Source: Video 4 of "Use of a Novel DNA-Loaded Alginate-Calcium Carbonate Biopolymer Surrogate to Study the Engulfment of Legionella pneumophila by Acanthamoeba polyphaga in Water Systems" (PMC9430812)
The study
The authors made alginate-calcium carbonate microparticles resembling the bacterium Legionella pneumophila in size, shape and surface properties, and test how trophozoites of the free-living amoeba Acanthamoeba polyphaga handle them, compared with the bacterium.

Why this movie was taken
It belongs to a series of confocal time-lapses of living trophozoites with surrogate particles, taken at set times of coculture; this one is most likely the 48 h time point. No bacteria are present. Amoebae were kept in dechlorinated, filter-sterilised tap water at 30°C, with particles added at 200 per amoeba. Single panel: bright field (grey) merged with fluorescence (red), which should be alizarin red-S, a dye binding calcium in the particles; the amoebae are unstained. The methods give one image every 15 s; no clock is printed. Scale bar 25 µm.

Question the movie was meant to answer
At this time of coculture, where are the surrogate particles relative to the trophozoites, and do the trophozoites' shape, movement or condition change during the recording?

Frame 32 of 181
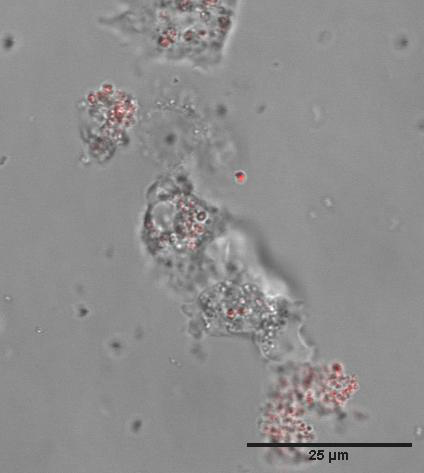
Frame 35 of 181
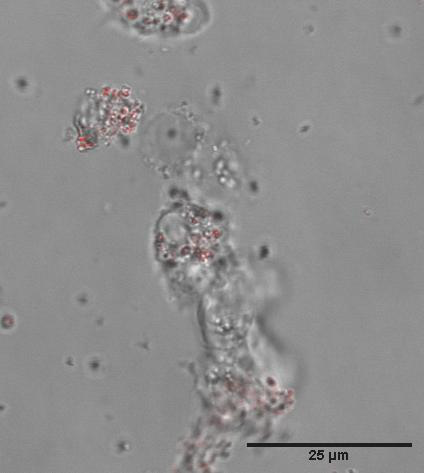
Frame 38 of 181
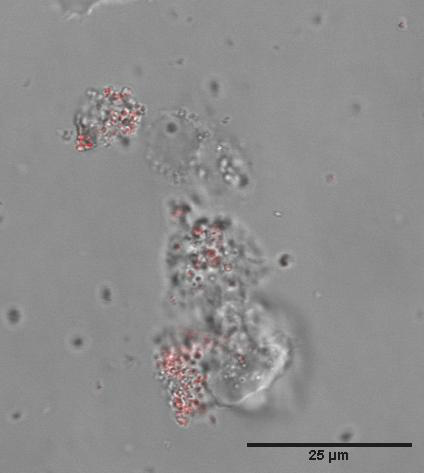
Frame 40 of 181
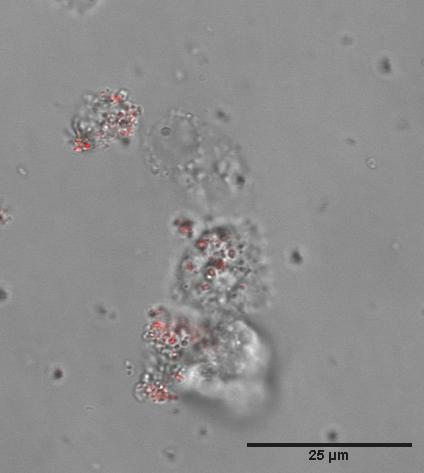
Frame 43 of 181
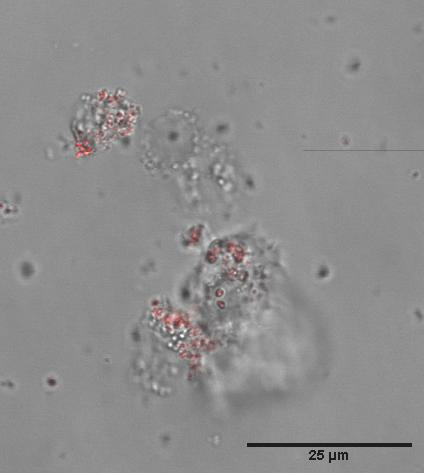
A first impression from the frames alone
A loaded trophozoite grips, drags and unfolds a particle aggregate, then leaves without visible consumption. Frames: the cell returns to the clump. The clump is then displaced and turned by about 8-14 µm, folded into a band, opened out and left behind. While cells hold it, it moves far more than after release, when it mainly drifts a few micrometres. Inference: adhesive traction, rather than phagocytosis, dominates the encounter, so amoebae may disperse, fold or gather particle deposits without eating them. That would matter for how well a surrogate represents bacterial transport. Why the cell leaves is unknown: satiety, clump size and poor recognition are all possible.

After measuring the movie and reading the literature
Two amoebae drag and refold a particle-laden raft
In one event, two living amoebae pull a raft of about 90 visible particles some 30 micrometres, and it narrows, reopens and is left largely whole; the paper labels this raft a burst amoeba, not a deposit of loose particles.

Limits first. This is one event in one movie. Nothing here measures adhesion, force or depth, and the other three movies offer no comparable raft. What can be tested is whether the raft moves more with cells on it, and whether it visibly shrinks.

The movement is real. Cell B comes in from below, stays beside the raft, turns away and returns at frames 32-34. Over the next 18 frames, about 4.5 minutes if the stated 15 s interval holds, the raft travels 28-30 µm, with 10.7 µm in one frame. Measured in the same way while free, it never steps more than 1.8 µm and covers at most 5.6 µm in 18 frames. It narrows at frames 40-49 and reopens at 50-52. True folding and tilting cannot be separated in a single plane.

Several results narrow the first reading. The move is about twice the 8-14 µm reported. A second trophozoite holds the other side from about frame 43 to 64. The raft is not still later: it creeps 14.5 µm with no active cell on it. And contact alone is not enough: of three contacts between a cell and a large clump, one gave a large drag; the others gave about 5 µm and almost nothing.

'Without visible consumption' survives a control. Dark-blob counts fall about 7% in the raft and about 11% in an untouched clump, so the fall needs no feeding. Loss of a few particles, or of particles out of focus, remains possible.

The paper changes what the object is. Fig. S4 appears to show the same field moments earlier, and its white arrow marks this raft as a lysed trophozoite. The text cites this movie for lysis and also says that cells expel large aggregates at 48 h. Whether it is remains or expelled material is not filmed. Either weakens the claim that the event informs transport of free surrogate particles. The dragging itself is not described in the text and figures I examined.

My inference is that crawling cells stick to a loose, flexible object and pull it. Failed engulfment is not excluded. The nearest work I opened shows Dictyostelium picking up, carrying and losing particles by unspecific adhesion, with contact failing in nearly half of cases. What is left as new is a single Acanthamoeba example with deformable cargo and two cells: clear to watch, modest in consequence.

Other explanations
1. Flow or stage drift made the main move. Against: free steps never exceed 1.8 µm and the upper clump is not carried. It may explain the later creep, though raft steps do not correlate with the small loose clump (0.05, -0.10). 4%.
2. Attempted but failed engulfment. For: B overlies or wraps the raft at frames 38-49, and these cells engulf the particles (Fig. S1). Against: no cup closure resolved, raft left. About 35%; compatible with adhesion.
3. Partial feeding. The blob drop of about 7% is no larger than the 11% in an untouched clump, so evidence for it is gone, but out-of-plane uptake cannot be excluded. 10-15%.
4. Tilting and focus imitate folding. The raft becomes strongly defocused at frames 53-57, and one plane cannot separate folding from tilting. Contributes about 40%.
5. Raft being expelled by B. It is separate at frame 1, before B enters. 4%.

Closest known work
PMC6364505 (opened, passages; nearest): Dictyostelium cells pick up, carry and lose microparticles by unspecific adhesion; 24 contact events (55%) led to carriage, the rest did not; cell groups move objects far larger than a cell. Same: crawling amoebae move cargo without taking it in, and contact often fails. Left as new here: one example in A. polyphaga, with a deformable raft handled by two cells.
PMC9430812 (source, opened): same movie; expulsion, lysis, possible attachment, not transport.
PMC7641382 (opened, passages): Acanthamoeba disrupt biofilms, partly by secreted factors; no dragging in the passages read.
PMC5417443 (abstract only): adhesion forces of A. castellanii to mannose coats.
Recalled only, not found: A. castellanii carrying clumps of Listeria as 'backpacks'; a lead that, if right, makes this less new.

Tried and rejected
Template tracking through contact failed (correlations down to 0.13, spurious steps up to 4.6 µm), so hand boxes were used and free motion was re-measured the same way. Red sum as particle count: rejected, an untouched clump doubles. My first count suggested about 13% loss after contact; the matched box and untouched-clump control removed that. Texture components merged raft and cells in contact. Shared-flow correlation was near zero, with rough tracking of the small clump. Traction, adhesion and volumetric tests cannot be run on these files, and no other movie has a comparable raft in sampled frames.

